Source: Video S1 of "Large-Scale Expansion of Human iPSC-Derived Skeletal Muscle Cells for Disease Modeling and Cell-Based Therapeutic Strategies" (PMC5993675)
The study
The authors turn human induced pluripotent stem cells (iPSCs), from healthy donors and Pompe disease patients, into myogenic progenitors without transgenes. They sort the progenitors by FACS (C-MET positive, HNK-1 negative), grow them, and test their properties as skeletal muscle cells in culture and in mice.

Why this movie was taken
It is part of testing longer differentiation of the sorted progenitors. At about 90% confluence they were switched to differentiation medium (DMEM high glucose, ITS-X) with 1% knockout serum replacement, not refreshed, for up to 12 days; they form multinucleated myotubes. One grey-scale transmitted-light view, apparently without fluorescent markers. No stimulation is mentioned. Donor line, exact day of differentiation, frame interval and scale are not stated; no clock or scale bar is visible in the frames supplied.

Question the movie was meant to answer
Do any cells in the culture move or change shape during the recording, and if so which ones, how and when?

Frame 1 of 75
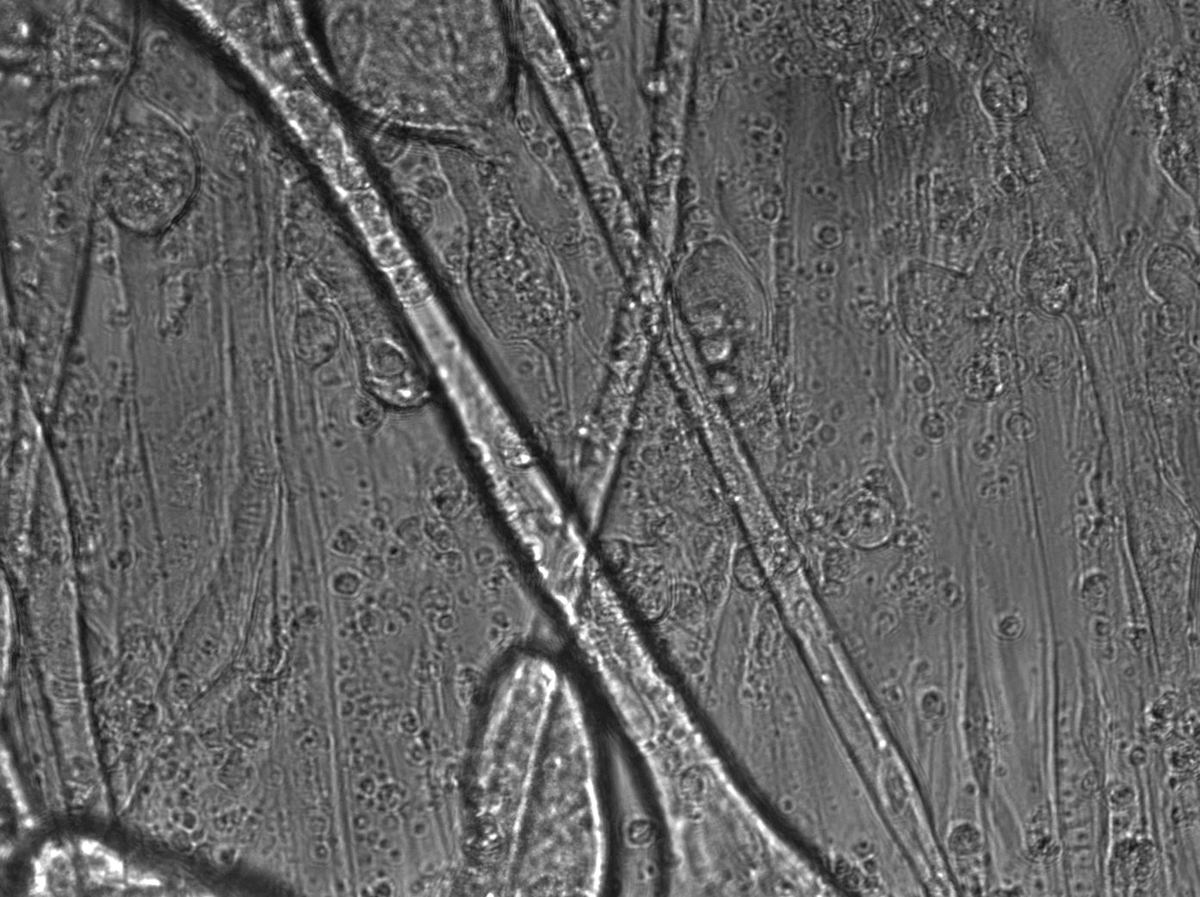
The culture has progressed from single myogenic progenitors to long multinucleated myotubes, the product of progenitors leaving the cell cycle, aligning and fusing. The thickest myotube runs diagonally across the field as a cable whose strong refractile edges suggest a rounded, raised cell; a side arm joins it near its upper end, and round outlines lined up inside its upper part are probably nuclei in a row. Thinner myotubes cross each other beside it, one passing to the thick one, so a pull in one could move its neighbours. Below, a blunt, swollen end is probably the tip of another myotube, perhaps partly detached. Flat, thin cells lie between them, probably unfused progenitors or other mononucleated cells, among granular, rounded bodies that may be dying cells.

In skeletal muscle generally, a membrane action potential makes voltage sensors open ryanodine receptors, the sarcoplasmic reticulum releases calcium, and myosin pulls on actin until calcium is pumped back. Other myotubes made from human pluripotent stem cells contract spontaneously, with spontaneous action potentials [PMC4672046] and calcium transients [PMC5760720]. With no stimulation mentioned, the movie asks whether any cell here does so.

A single frame cannot show whether these myotubes are relaxed or shortened, and I cannot securely resolve sarcomere striations. It serves as the reference shape.

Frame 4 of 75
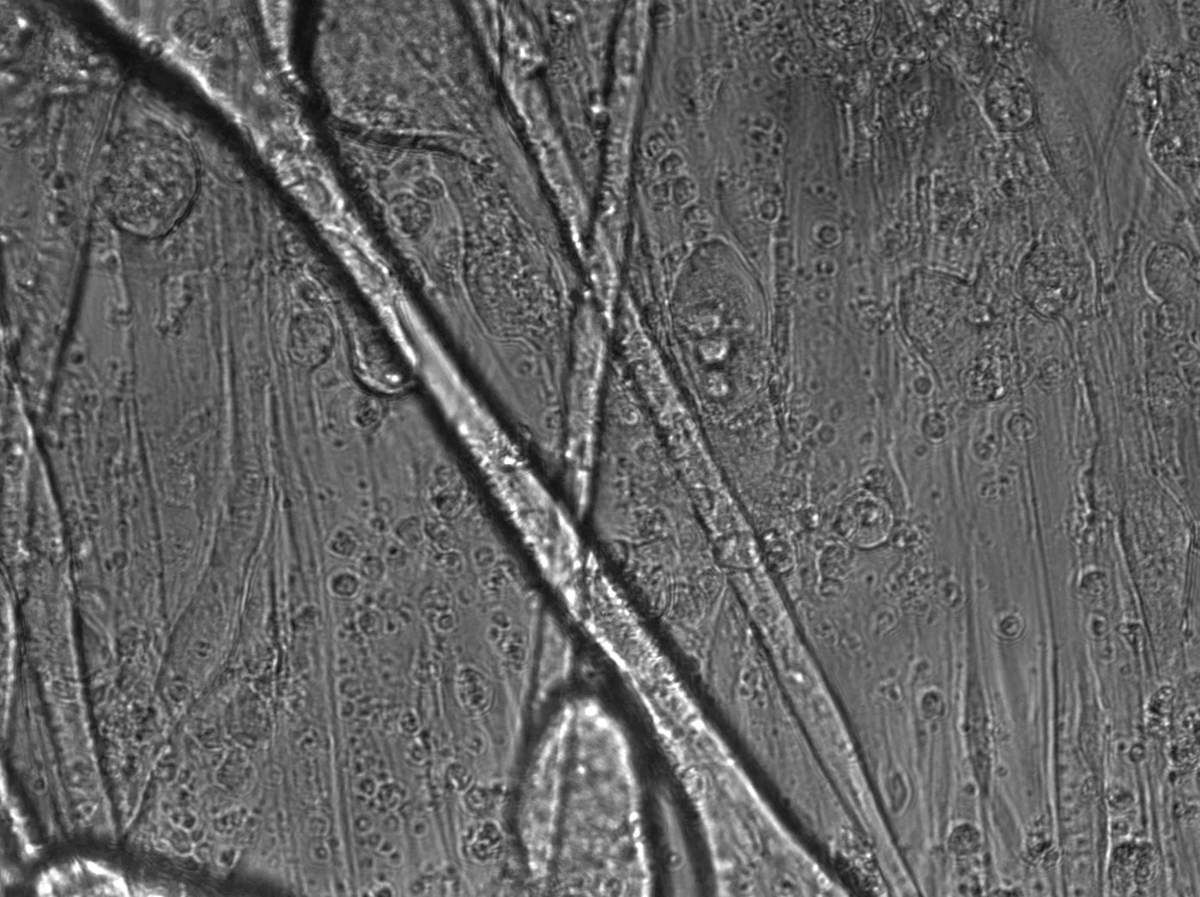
Several myotubes have shortened or been pulled abruptly, most likely because spontaneous excitation released calcium and engaged their myosin. They hold still through frame 3, then jump within one frame interval: the thick myotube's upper part swings away from the crossing pair while its lower part shifts the opposite way, the pair is drawn toward it, and the blunt-ended myotube recoils along its axis and toward the thick one. Beyond the pair, a thin elongated strand also starts to shorten, its two ends shifting toward each other, which fits active contraction there better than drag from one side. Many flat cells between them hardly move, which argues against stage drift, though some near the myotubes are tugged slightly. Fusion or migration would probably be far slower, though the frame interval is unknown.

I cannot tell which of the main myotubes fire and which are dragged. The row of probable nuclei is now harder to recognise, perhaps because the myotube slid or rolled. One thin myotube seems to cross the thick one and continue beyond. Relaxation has not been seen.

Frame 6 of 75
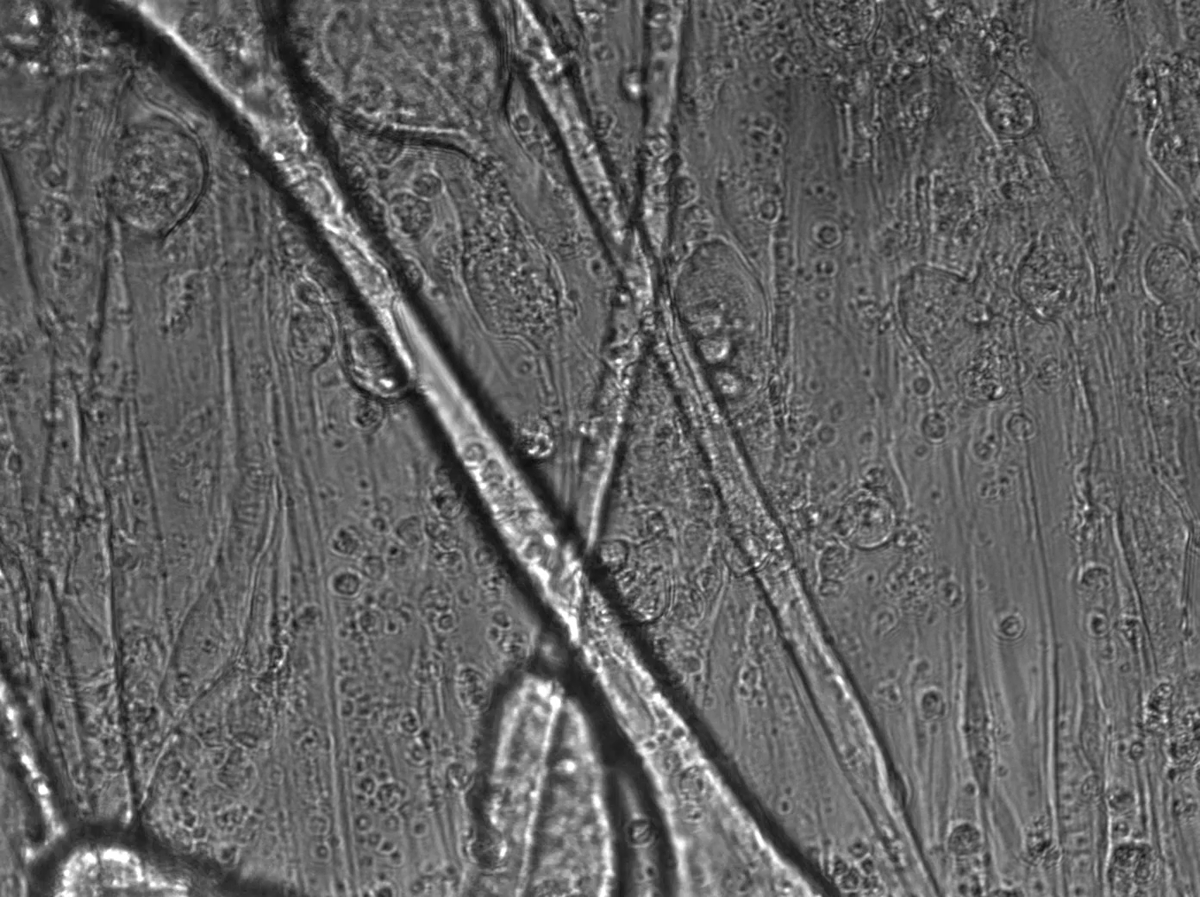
The main group of myotubes is probably relaxing after the twitch, as the sarcoplasmic reticulum takes calcium back up, myosin lets go and stretched attachments recoil. The crossing pair moves back away from the thick myotube over both frame intervals, and that myotube's lower part retreats the opposite way until it passes its starting position. This return spans at least two intervals against one for the jump, as expected if relaxation is slower than activation.

The cells are not in step. The thick myotube's upper part and the blunt-ended myotube make most of their return only in the second interval, while the side arm keeps edging away from the pair. The thin strand beyond the pair goes on shortening as the main group lets go. The thin myotubes at the far edge, on the other side of the thick one, barely joined the first jump but now sweep toward the centre, so they are probably contracting after a delay, or being pulled from outside the field.

Granules and round, probably nuclear outlines slide along the thick myotube's axis, so its interior shifts with it. Most flat cells stay near their places. Calcium itself is not seen.

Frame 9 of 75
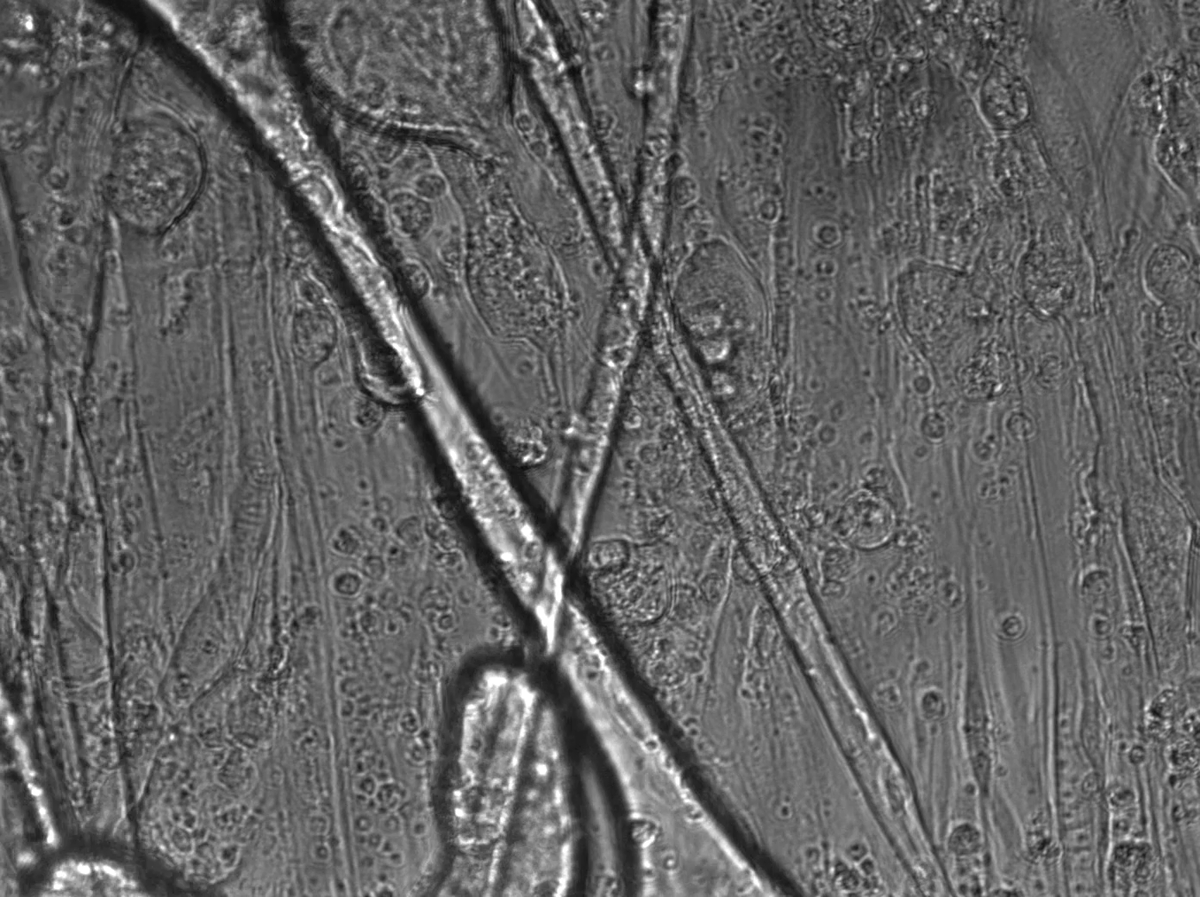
The myotubes are still relaxing, but they do not simply recoil to where they started. The upper part of the thick myotube swings partway back toward the crossing pair, mainly early, while its lower part and the blunt-ended myotube drift sideways well past their starting positions. In the last interval the whole thick myotube and the blunt one step farther away from the pair together, by nearly a tenth of the thick one's width. Elastic recoil alone should not carry cells past a resting position, so either the starting state was already under tension, or another cell is pulling them.

The thin myotubes at the far edge reach their most inward position near frame 7 and then swing back outward, fastest in that same last interval, as expected if they are relaxing from their own later contraction; their release may let the thick and blunt myotubes shift with them. The strand beyond the pair lengthens again at a similar time, also later than the main group.

One thin myotube of the pair now shows more clearly crossing the thick one toward the blunt tip, a likely route for passing on force. The pair's crossing point hardly moves. No new abrupt twitch is visible, and most flat cells stay in place.

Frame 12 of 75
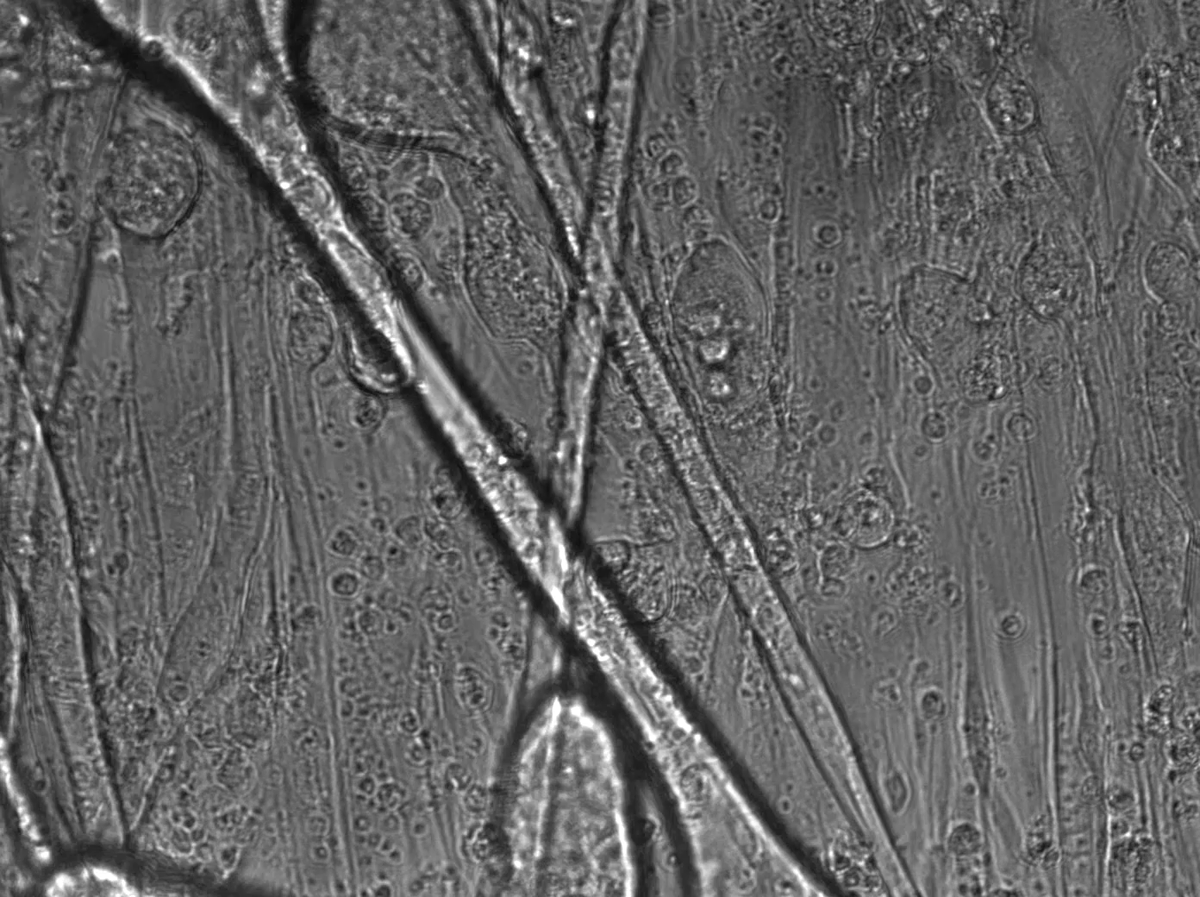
The main group contracts a second time, and the pattern is close to the first twitch, so the same excitable cells are probably firing again from within. It is nearly still at first, with only small steps, suggesting relaxation had largely finished. Then within one frame interval the thick myotube's upper part swings away from the crossing pair and its lower part the opposite way, while the pair is drawn toward it. The blunt-ended myotube shortens or is pulled back along its axis and sideways toward the thick one, and the strand of cells beyond the pair shortens again from both ends.

That retreat of the blunt cell exposes a thin strand joining its now tapered tip to the crossing, so it is probably tethered there, which weakens my suggestion of a partly detached end.

The thin myotubes at the far edge move just before this jump, but they are still swinging outward, finishing their own delayed relaxation; the jump then tugs them farther the same way. Their movement is therefore no sign that they trigger the twitch. The main jumps are eight frames apart, too few for a rhythm. Most flat cells again stay put.

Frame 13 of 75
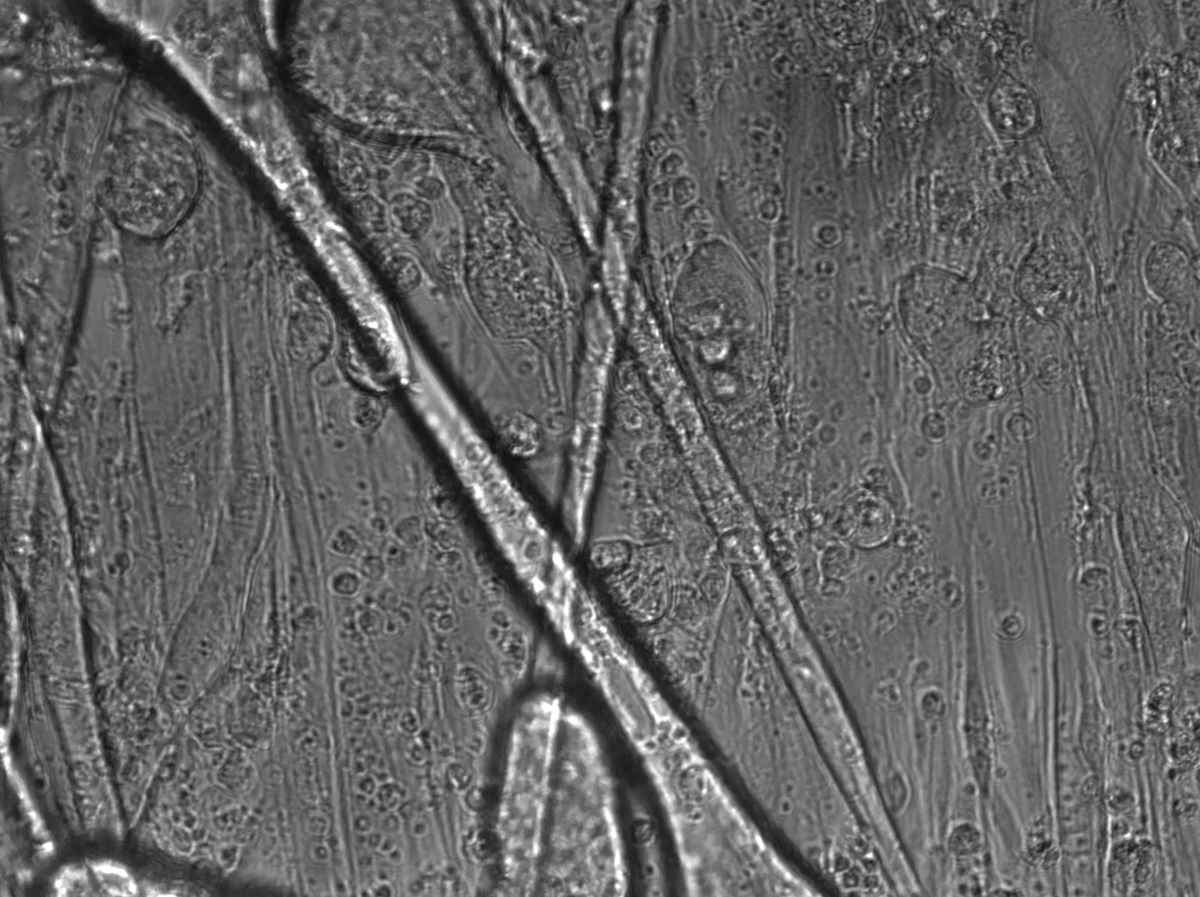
The second contraction is already giving way to relaxation in part of the network, while the thick myotube's upper part is still being pulled. The crossing pair swings back away from the thick myotube, whose lower part retreats the opposite way. The blunt-ended myotube shifts sideways and its tip broadens from a taper to a rounded dome, as expected if tension on its probable tether eases. These are the same directions as in the first relaxation, probably because calcium is being pumped back and stretched attachments recoil.

The thick myotube's upper part and side arm instead move a little farther from the pair, uncovering a stationary rounded body beside its middle. That stretch may still be shortening, or a cell attached to the side arm may be pulling it; shape alone cannot separate these.

Flat cells again stay put. The repeated uneven release favours a stable pattern of mechanical coupling, though two cycles are little evidence.

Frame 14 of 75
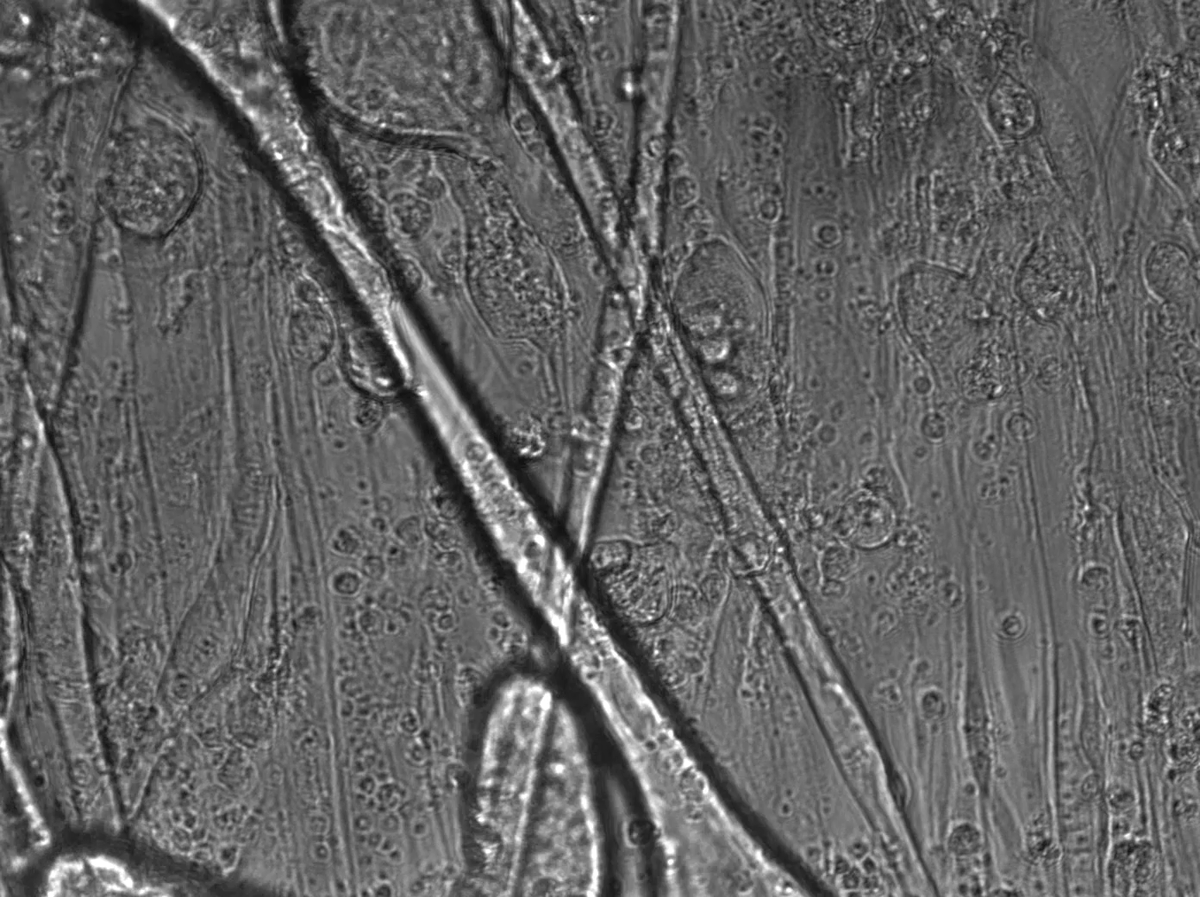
Relaxation now reaches the whole main group of myotubes, including the stretch that was still being pulled. The thick myotube's upper part and side arm swing back toward the crossing pair, partly covering again the rounded body uncovered last time. The pair keeps moving away from the thick myotube, while the thick myotube's lower part shifts the opposite way around its middle, which moves less. The blunt-ended myotube moves sideways away from the thick one, and its tip advances to cover most of the exposed strand, as expected if it is lengthening or being drawn out by its tether.

Calcium reuptake with elastic recoil remains the likely cause. The thick myotube's upper part begins returning about two frames after the jump, as it did the first time, but the side arm now returns with it, whereas after the first twitch the arm stayed displaced. The load on the arm therefore probably differs between twitches.

The strand beyond the pair is still fully shortened while the main group lets go, so it again relaxes later, probably as a separate contractile cell. The far-edge myotubes barely move and show no delayed inward sweep so far, and most flat cells stay put.

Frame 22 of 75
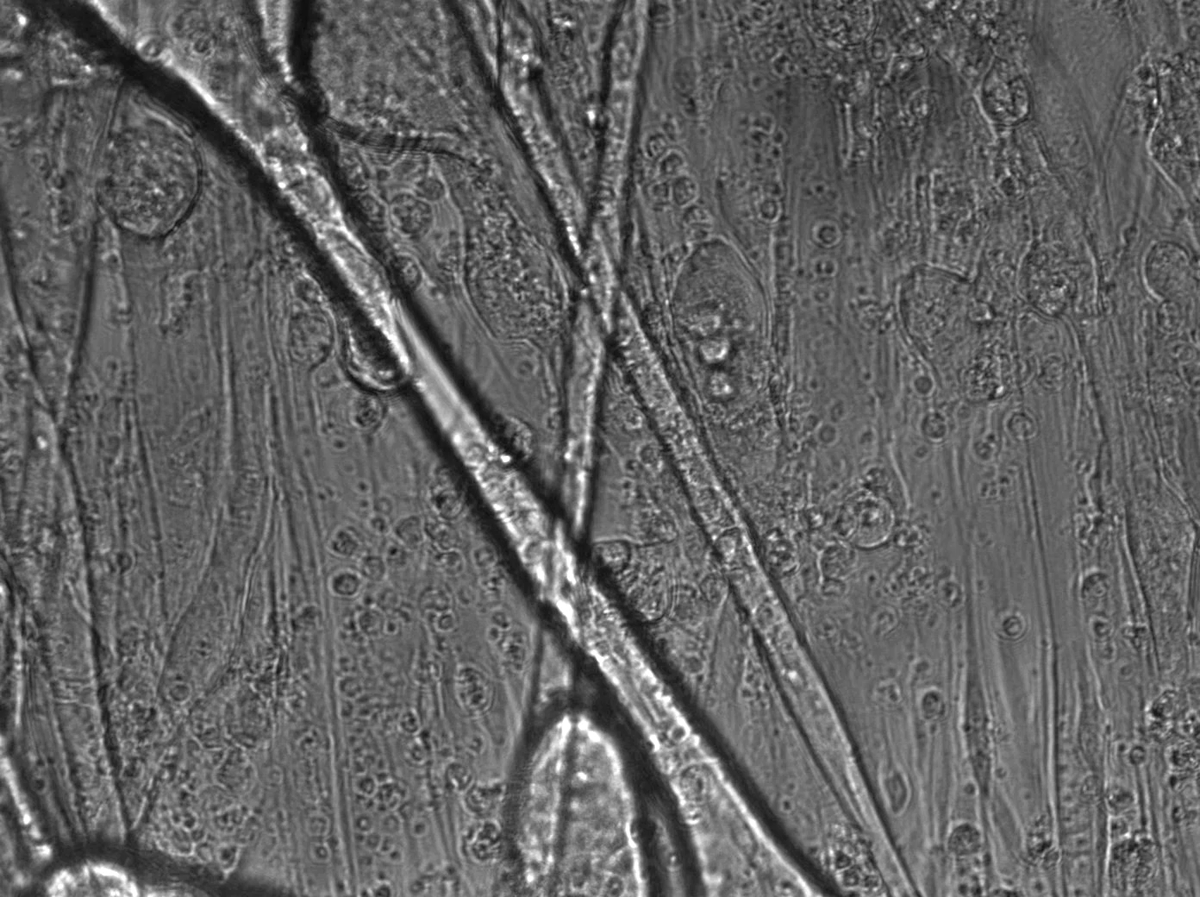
The main group of myotubes rests and then contracts a third time, probably because the membrane has recovered and fired again, releasing calcium from the sarcoplasmic reticulum. After frame 14 the cells settle, then creep only slightly and stay nearly still through frame 20, so relaxation finishes before the next pull. At frame 21 the thick myotube's upper part and the crossing pair jump, and both go further by frame 22, in the familiar directions. This onset spans more than one interval.

The blunt-ended myotube retreats toward the thick one, re-exposing the thin strand at its tip. A line down its middle appears to continue that strand, so the strand may run along or under this cell rather than ending at its tip, as I had suggested.

Successive contractions begin eight and nine frames apart, hinting at regular pacing. The far-edge myotubes start to shift inward only in the last step, after the main group has jumped, as they did after the first twitch but not the second, so they follow rather than trigger it. The strand beyond the pair, which shortened with the first two twitches, does not shorten this time, which supports its being a separate unit that does not always respond. Most flat cells stay put.

